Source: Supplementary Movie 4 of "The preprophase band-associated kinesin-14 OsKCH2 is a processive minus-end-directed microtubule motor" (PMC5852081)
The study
The authors purify fluorescent pieces of OsKCH2, a plant motor protein from Oryza sativa, and use TIRF microscopy to examine how they behave on microtubules in vitro. There are no cells in this movie.

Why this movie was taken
It is one of two example movies of the single-molecule motility assay for GFP-OsKCH2(289-767), a shortened protein with the motor domain and the two predicted coiled-coils beside it, but without the actin-binding domain and the C terminus. Green is GFP on the motor molecules, diluted so that individual ones can be seen. Red is a HiLyte 647-labelled, taxol-stabilised microtubule fixed to the coverslip; it is polarity-marked, with a brighter plus end. The buffer contains 1 mM ATP. Top panel: red channel alone, with a white arrowhead at the plus end. Bottom panel: green and red together. One frame every 2 s for 10 min; the printed clock is min:sec. Scale bar 5 µm.

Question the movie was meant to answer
How do individual motor molecules behave on a single microtubule over time, relative to its marked end?

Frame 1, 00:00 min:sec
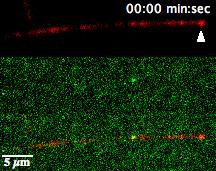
Two GFP-OsKCH2(289-767) motors sit on the lattice of a single microtubule: a bright GFP spot roughly 11 µm from its plus end and a fainter one at about 20 µm. The taxol-stabilised microtubule neither grows nor shrinks, so it serves as a fixed track of about 30 µm, with its tubulin dimers all pointing the same way. The arrowhead marks the brighter plus end, so minus-end-directed travel would carry a motor away from it.

Kinesin motor domains bind tubulin and use ATP binding and hydrolysis to drive cycles of stepping and release. Kinesin-14s generally move toward the minus end, but most are considered nonprocessive: a lone dimer lets go after little or no directed travel [PMC5216134], and sustained transport needs teams of motors. This fragment keeps the motor domain and adjacent coiled-coils, which probably pair two chains, but lacks the actin-binding domain. The assay therefore asks whether a few molecules, with no actin or cargo to cluster them, can walk, diffuse or merely bind and release in 1 mM ATP.

The spots above the filament are the same motors shown again in a GFP-only view, not extra motors stuck to the glass. One frame cannot show whether either bound motor is moving, nor how many molecules each spot contains.

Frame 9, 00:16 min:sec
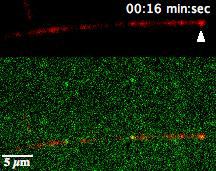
The fainter of the two GFP-OsKCH2(289-767) motors is walking toward the minus end. Its spot goes from about 20.3 µm from the plus end at 00:00 to 20.8 µm at 00:08 and 21.8 µm at 00:16, about 1.5 µm at 0.09 µm/s. The spot is dim but can be followed through almost the whole interval, so it is most simply one motor rather than a series of landings. If it takes 8 nm steps, as typical of kinesins, that is nearly 200 net steps without letting go, far more than a single power stroke of a few nanometres. The even, one-way advance also suits stepping better than diffusion, though 16 s is short.

The brighter motor stays bound for all 16 s and shifts by no more than about 0.1 µm, near the localisation error. It may be stepping very slowly or held in a tightly bound or damaged state. Because it stays put on the same track, stage drift does not explain its neighbour's advance.

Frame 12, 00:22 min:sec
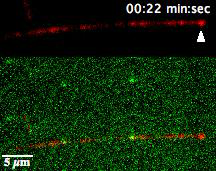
The fainter GFP-OsKCH2(289-767) motor stays on the lattice and makes further net progress toward the minus end, which strengthens the case for walking. It moves about 0.4 µm in 6 s, to roughly 22.2 µm from the plus end, or about 0.07 µm/s, close to its earlier pace. Its faint spot can be followed through every frame, so release and a fresh landing is unlikely. Progress is uneven, with most of the shift between 00:18 and 00:20 and an apparent slight return by 00:22 that is within localisation error.

The motor has now gone almost 2 µm in 22 s in one direction, which slow diffusion could give only by chance.

The bright motor remains about 11 µm from the plus end. Its immobility on the same track suggests the two molecules or assemblies are in different states, perhaps one active and one locked, damaged or stepping very slowly.

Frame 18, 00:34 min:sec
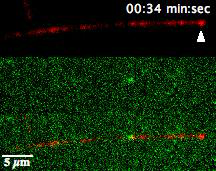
The walking GFP-OsKCH2(289-767) motor dims but keeps going toward the minus end. Its spot is weaker after 00:22, yet it can still be picked out at about 22.4 µm from the plus end at 00:26, 22.7 µm at 00:30 and 23.1 µm at 00:34, or about 0.08 µm/s. The same pace before and after the dimming argues against release and a new landing. The dimming may reflect one of two GFPs bleaching or blinking, or the motor sitting a little higher in the evanescent field.

The bright motor persists. It holds its place near 11.1 µm until about 00:30, then the centre of its spot lies 0.2–0.4 µm toward the minus end by 00:34. That could be slow stepping, or a second motor bound too close ahead of it to be resolved; separation into two spots would decide.

A faint signal about 4 µm from the plus end at 00:32 is too brief to call a landing.

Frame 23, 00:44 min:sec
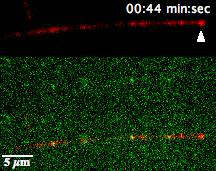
The bright spot now resolves into two GFP-OsKCH2(289-767) motors, one of which walks away toward the minus end while the other stays. By 00:38 the two lie about 1 µm apart. The leader is near 12.4 µm from the plus end at 00:38 and 12.6 µm at 00:42, and a dim signal near 13.1 µm at 00:44 is probably the same motor still advancing at roughly 0.1 µm/s. The one left behind is back near 11.2–11.3 µm, so the apparent shift by 00:34 was probably the unresolved pair drawing apart. Whether the leader had passed the slow motor or landed just ahead of it cannot be seen.

The first runner continues, from about 23.1 to 23.9 µm, and brightens again. A third motor lands about 4.8 µm from the plus end at 00:40 and has reached 5.2 µm by 00:44. Signals near 19 µm, and near 8 µm between 00:36 and 00:42, come and go without a clear run, which would fit brief binding and release.

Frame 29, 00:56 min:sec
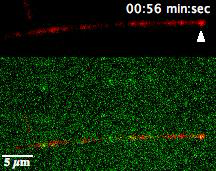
Three GFP-OsKCH2(289-767) motors now walk toward the minus end at once. The first runner goes from about 23.9 to 25.3 µm from the plus end by 00:56, near 0.12 µm/s, extending one trackable run from 20.3 µm at 00:00. The motor that separated from the slow one is dim between 00:44 and 00:54, near 13.3 µm at 00:46 and 14.4 µm by 00:54, then brightens near 14.7 µm at 00:56, so the signal there is most simply this walker rather than a new landing. The motor that landed near the plus end moves from 5.2 to 8.2 µm, about 0.25 µm/s, roughly twice as fast. All three shifts run the same way, which favours directed stepping over diffusion.

The slow motor stays near 11.4 µm while its brightness fluctuates, so a tightly bound or rarely stepping state still fits. It shares lattice and ATP with the walkers, so its slowness is probably its own. The 19 µm signal is gone by 00:46, consistent with brief binding.

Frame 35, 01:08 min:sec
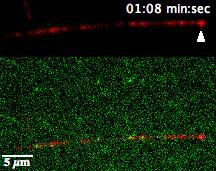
Three GFP-OsKCH2(289-767) motors keep advancing toward the minus end together, strengthening the case for processive, ATP-driven walking. The motor near 14.7 µm from the plus end at 00:56 reaches about 15.6 µm at 01:02 and 16.6 µm at 01:08. It averages about 0.16 µm/s and continues the run that began beside the slow motor near 12.4 µm at 00:38. The motor farthest from the plus end goes from about 25.3 to 26.6 µm, roughly 0.1 µm/s, so its run now exceeds 6 µm. The third advances from about 8.2 to 9.5 µm, slowing to about 0.1 µm/s as it comes within 2 µm of the slow motor.

Diffusing motors should also back up, so this shared direction makes unbiased diffusion unlikely. A few molecules evidently suffice, although each spot could still hold more than one dimer.

The slow motor, near 11.5 µm, barely shifts while its neighbours move, so its arrest is probably its own state rather than lack of ATP.

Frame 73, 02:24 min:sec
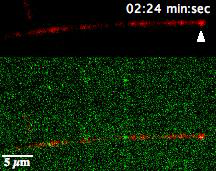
Several GFP-OsKCH2(289-767) motors make long minus-end-directed runs, the best evidence yet for processive walking. The first runner goes from 26.6 µm to about 31.7 µm from the plus end by 01:52, slowing near 29.3–29.7 µm between 01:24 and 01:36. Its whole trackable run is about 11 µm in 112 s, or 0.1 µm/s, and ends where the labelled lattice fades out. The walker that started beside the slow motor goes from 16.6 to 20.8 µm by 01:46, pauses there for some 10 s, and is near 24.5 µm at 02:24, about 12 µm in all if the spot leaving the pause is the same molecule. Another motor lands near 22.5 µm at 01:32 and reaches about 27.8 µm by 02:24, with some dark frames late in its run. No GFP accumulates at the minus end, so motors arriving there probably let go or bleach.

The slow motor is not arrested but creeping, from 11.5 to 12.3 µm, about 0.01 µm/s. A walker coming from the plus end closes to about 1 µm behind it at 01:12 and is then lost to view. The slow spot brightens around 01:22–01:34, as if joined, but no walker clearly emerges ahead.

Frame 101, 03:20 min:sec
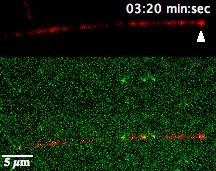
GFP-OsKCH2(289-767) motors turn over while one slow motor stays bound. The walker near 24.5 µm from the plus end reaches about 25.5 µm by 02:32 and is then lost, and new motors appear behind it. This fits reversible binding from solution: bleaching can explain losses, but not new signals.

The slow motor dims around 02:34–02:50 without disappearing, and moves only from 12.3 to 12.6 µm, so it is most simply one long-lived motor whose GFP signal fluctuates.

A motor first clear near 5.5 µm at 02:40 walks slowly to 6.3 µm at 03:00 and 7.6 µm at 03:20, about 0.05 µm/s. Another appears near 8.8 µm at 03:14 and is at 9.2 µm by 03:20. A signal near 16.4 µm lasts from about 03:04 to 03:12, fitting brief binding.

The motor that was near 27.8 µm at 02:24 advances to about 29.2 µm by 02:44 and then stops, holding its place to 03:20. It sits on the lattice some 2.5 µm short of where the label ends, so a walker can switch to a long pause without letting go.

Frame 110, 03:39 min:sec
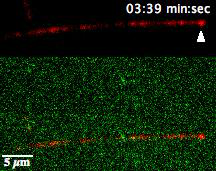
One GFP-OsKCH2(289-767) motor walks toward the minus end while a slow one stays almost fixed ahead of it on the same lattice. The motor about 9.2 µm from the plus end reaches roughly 9.9 µm at 03:27, 10.3 µm at 03:33 and about 11.0 µm by 03:39. That is about 0.09 µm/s with no clear backward excursion, despite dim frames, so directed stepping fits better than diffusion.

The slow motor near 12.6 µm holds within about 0.2 µm throughout. The gap between the two closes to about 1.6 µm, which may soon show whether a walker can pass a nearly stalled motor. The motor from 7.6 µm dims after 03:22 but weak signal stays near 8.0 µm, so it has probably paused rather than left.

The motor parked about 2.5 µm short of the minus end recurs in place through 03:37 and is weak at 03:39. It has lingered there for close to a minute, still without accumulation at the tip. A separate brief signal overlaps the short neighbouring filament at 03:39.

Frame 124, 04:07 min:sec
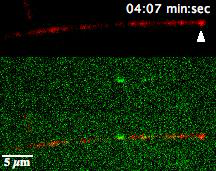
The walking GFP-OsKCH2(289-767) motor catches up with the slow one and probably begins to pass it. It is about 11.7 µm from the plus end at 03:49, as its 0.09 µm/s pace predicts, and closes to about 0.6 µm behind the slow motor at 03:53. By 03:57 one brighter spot sits near 12.7 µm, consistent with combined GFP signal. By 04:05 the spot is best described as two again, one near 12.8 µm and one near 13.3 µm on the minus-end side. A walker that never slowed would be at about 13.2 µm by then, so passing with little delay, perhaps on a neighbouring protofilament, fits well. A new landing or a restart of the slow motor remains possible until the two separate further.

The paused motor behind them resumes, from about 8.0 µm at 03:45 to 8.6 µm at 03:57 and 9.2 µm at 04:07. The motor parked about 2.5 µm short of the minus end is lost after 03:53, more than a minute after it stopped, through release or bleaching. A GFP spot off the lattice at 03:49 lasts one sampled frame, suggesting brief nonspecific contact with the glass.

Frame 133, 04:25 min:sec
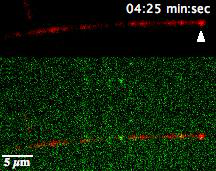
The merged GFP-OsKCH2(289-767) spot separates, leaving the slow motor near 12.9 µm from the plus end while a second signal moves ahead. The leading signal is near 13.6 µm at 04:09 and 13.9–14.1 µm by 04:15, on the line of the walker that came from behind at about 0.09 µm/s. Passing is therefore the simplest reading, and the slow motor did not block the walker. The identity of the overlapping motors cannot be proved with one label. The leader is then lost; a faint signal near 14.8 µm at 04:25 could be its continuation.

Behind, the motor from 9.2 µm advances to about 10.2 µm at 04:17, hesitates or slips back slightly by 04:21, and is near 10.5 µm, dim, at 04:25. Over more than 100 s it has walked about 5 µm with pauses, at 0.04 µm/s, so speed varies between and within runs. A further motor appears near 18.2 µm at 04:21. GFP near 4.4 µm and at the plus end at 04:21 is gone by 04:25, fitting brief contacts.

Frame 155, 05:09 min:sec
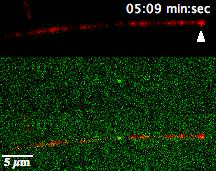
Two GFP-OsKCH2(289-767) motors make fresh minus-end-directed runs while the slow one creeps between them. On the plus-end side, a walker goes from about 3.4 µm from the plus end at 04:25 to 4.3 µm at 04:39 and 5.5 µm at 04:51, about 0.09 µm/s. From 04:47 a second signal lies about 1 µm ahead of it, near 6.1–6.5 µm, and by 04:53 a single brighter spot sits near 6.6–6.8 µm. After 04:55 only weak scattered signal follows, near 8.5–9.5 µm, so the fate of this pair is unclear.

Ahead of the slow motor, the motor near 18.4 µm at 04:25 is dim but steady, reaching about 19.6 µm at 04:33, 21.5 µm at 04:43 and 22.6 µm by 04:51. At about 0.17 µm/s it is one of the faster runs here. It is then lost, short of the minus end.

The slow motor is present throughout, moving from 12.9 to 13.3 µm in 44 s, near 0.01 µm/s. It probably dwells mostly in a strongly bound state, perhaps with an impaired head.

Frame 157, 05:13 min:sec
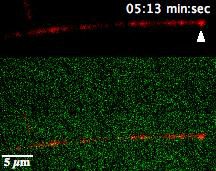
The slow GFP-OsKCH2(289-767) motor dims abruptly but probably stays on the lattice. Its spot is bright at 05:09, about 13.3 µm from the plus end, then falls to about half at 05:11 and lower at 05:13, where weak signal remains at the same place. No step toward the minus end comes first. A motor that had let go would leave no signal at its site, so the residue better fits a drop in fluorescence, such as blinking or bleaching of one of the GFPs on a dimer. This motor's signal has dipped before and recovered in place, which also favours blinking, although release of one motor from a small assembly cannot be excluded.

Apart from this motor and a faint, isolated signal near 9 µm, the lattice is empty, and no walker was seen reaching the slow motor to knock it off. Recovery at the same place would support one continuously bound motor; lasting loss would mean bleaching or release.

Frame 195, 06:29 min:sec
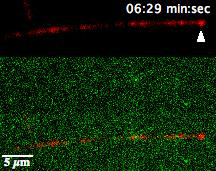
One GFP-OsKCH2(289-767) motor makes a long, steady run toward the minus end. It lands about 4.0 µm from the plus end at 05:21 and passes 6.0 µm at 05:37, 7.9 µm at 06:01 and 9.2 µm at 06:13, reaching 10.5 µm at 06:29. That is over 6 µm in 68 s, about 0.09 µm/s, with only single dim frames and no lasting reversal, among the cleanest evidence here for processive ATP-driven stepping.

The slow motor's signal recovers in place by 05:21, so it had dimmed rather than left. It creeps on, from 13.4 to about 14.0 µm.

A second walker, first clear near 11.5 µm at 05:21, approaches it and reaches about 12.6 µm by 05:31, then vanishes about 1 µm short. Another signal appears ahead of the slow motor near 14.7 µm at 05:33 and walks to 16.6 µm by 05:49, about 0.13 µm/s. If one motor did both, it crossed 2 µm in a few seconds, much faster than its pace on either side, so a release and a separate landing are likelier than passing.

A GFP spot off the lattice at 06:29 is probably motor touching the glass.

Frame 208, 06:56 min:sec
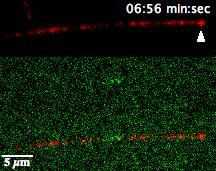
One GFP-OsKCH2(289-767) motor walks steadily toward the minus end and closes on the slow motor ahead of it. The walker moves from about 10.5 µm from the plus end at 06:29 to 11.2 µm at 06:37, 12.3 µm at 06:48 and 13.4 µm at 06:56. That is about 3 µm at 0.11 µm/s, visible throughout with no clear backward excursion. Its run began near 4 µm, so it has now covered more than 9 µm, though the spot may hold more than one dimer.

The motor ahead is the same slow one as before: it creeps from about 14.0 to 14.4 µm, near 0.01 µm/s. The walker crosses 12.6–13.3 µm, where the slow motor sat minutes earlier, without an obvious pause. That weakens the idea of a lattice roadblock there and makes slowness look like a property of that molecule, which carries it along.

The gap shrinks from about 3.5 to 1 µm, setting up another test of passing. Signal near 4 µm at 06:37 is gone by 06:41, fitting brief contact.

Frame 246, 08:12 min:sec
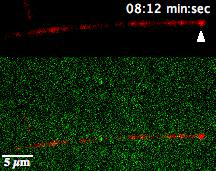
The walking GFP-OsKCH2(289-767) motor reaches the slow one, and a single spot carries on. At 06:57 the two lie about 1 µm apart, near 13.7 and 14.6 µm from the plus end; by 07:01 only one spot is clear, near 14.8 µm. It is no brighter than either motor alone, and nothing emerges ahead of it, so one of the pair probably released or bleached. The survivor moves unusually fast at first, to 15.2 µm by 07:09, about 0.05 µm/s, then slows: 15.5 µm at 07:22, 16.0 µm at 07:46 and 16.2 µm at 08:12. Either the walker slowed after the encounter, or the slow motor was briefly hurried along and its partner was lost. The movie cannot say which, and unlike the earlier encounter there is no sign of passing.

Another motor runs nearer the minus end, from about 25.8 µm at 06:55 to 28.4 µm at 07:19 and about 30 µm at 07:28, roughly 0.12 µm/s. It disappears close to the end without accumulating there.

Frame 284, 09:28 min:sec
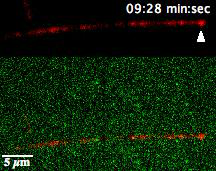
The slow GFP-OsKCH2(289-767) motor never fully stalls: it stays bound and keeps creeping toward the minus end. It moves from about 16.2 µm from the plus end to 16.6 µm by 08:50 and 17.0 µm by 09:28, with no clear backward shift. That is about 0.01 µm/s, a tenth of the usual pace and roughly one net 8 nm step per second if each counts once. Free diffusion over 76 s would probably wander more and reverse, so rare ATP-driven steps from a mostly tightly bound state fit better, perhaps with one impaired head. The spot is visible throughout, bright until about 09:20 and only a little weaker after.

Ahead of it, other motors make short runs of about 10 s, all toward the minus end: from about 24.2 to 25.5 µm around 08:15–08:26, 29.7 to 31.5 µm around 08:22–08:33, and 20.0 to 21.5 µm around 08:48–08:58. Their paces, about 0.13–0.18 µm/s, match the faster walkers. A signal near 26 µm at 08:50 lasts only a frame or so, fitting brief contact. A spot at 09:28 lies about 0.7 µm off the lattice, probably motor touching the glass.

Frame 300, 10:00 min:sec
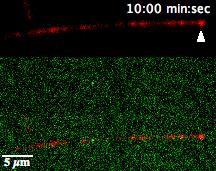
The slow GFP-OsKCH2(289-767) motor stays on the lattice to the end, still creeping toward the minus end. It goes from about 17.0 µm from the plus end to 17.2 µm by 09:38, turns dim from about 09:42 to 09:52 with weak signal in most frames, and is near 17.6 µm at 10:00. That is 0.02 µm/s or less and close to where its earlier pace would put it, so a bound motor whose GFP dims or blinks fits better than release and a chance landing. A slow spot can be followed from 11.0 µm at 00:00, about 6.5 µm in ten minutes at 0.01 µm/s, although its encounters with walkers leave room for an exchange of molecules. The off-lattice spot is gone by 09:34, fitting brief contact with the glass.

Across the movie, the clear runs all head toward the minus end near 0.1 µm/s, some for 10 µm or more, mixed with pauses and creeping. Without actin or cargo, small numbers of these motors therefore appear to walk processively, unlike many lone kinesin-14 dimers, although the movie does not establish how many molecules each spot contains.

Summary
GFP-OsKCH2(289-767) motors bind from solution to a fixed, polarised microtubule and probably use repeated ATP-driven steps to walk toward its minus end, until they release or bleach. One motor, already bound at 00:00, walks about 11 µm, from 20.3 to 31.7 µm from the plus end, by 01:52. A second separates from a slow motor at about 00:38 and probably covers 13 µm by 02:32. Further runs fill the movie, including 03:14–04:15, 04:20–04:51 and 05:21–06:56, mostly near 0.1 µm/s. One motor walks until 02:44, then parks about 2.5 µm short of the minus end until 03:53. Meanwhile a slow motor creeps from 11.0 to 17.6 µm over the whole ten minutes, about 0.01 µm/s, dimming at times, as at 05:11–05:13, but never clearly leaving. Walkers catch up with it; one probably passes at 03:57–04:15, while at 06:57–07:01 two spots become one and none emerges ahead.

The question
Individual GFP spots bind, move along the microtubule away from its marked plus end, and sometimes pause or creep for long periods. No clear sustained plus-end-directed run appears. The movie answers direction clearly. It also supports processivity well: single spots can be followed for about 10 µm, as in 00:00–01:52 and 05:21–06:56, far beyond one power stroke. In the same paper's movies of OsKCH1(292-744) and of the shorter OsKCH2(289-720), motors bind briefly or sit still without such runs, so the runs are not a general product of the assay. The movie cannot show that each spot is one dimer, nor separate release from bleaching. That ATP powers the walking is inferred, since no nucleotide control is shown here.

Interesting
1. Walking, parked and creeping motors share one lattice and one ATP supply. The slow motor may have an impaired head, or be a small aggregate. I am confident of the range of behaviour, and fairly confident that a walker can pause or park. I am not confident that the slow spot is one molecule throughout. Counting GFP bleaching steps while tracking would help.

2. A slow motor does not always block a walker. At 03:57–04:15 the walker's line continues past it at nearly unchanged pace, perhaps on another protofilament. At 05:31 and 07:00 the walker or its partner seems to be lost instead. Confidence in passing is moderate. Two-colour motors at higher frame rates would settle it.

3. No GFP accumulates at the microtubule's minus end, although one motor reached about 31.7 µm at 01:52. It slowed near 29.3–29.7 µm, and another parked near 29.2 µm for over a minute, just past a stretch where the tubulin label is interrupted. A lattice defect there could hold motors, but two events are few and other motors ran through. Confidence is low. Mapping repeated pauses against lattice defects, with bleaching-corrected dwell times, would test it.

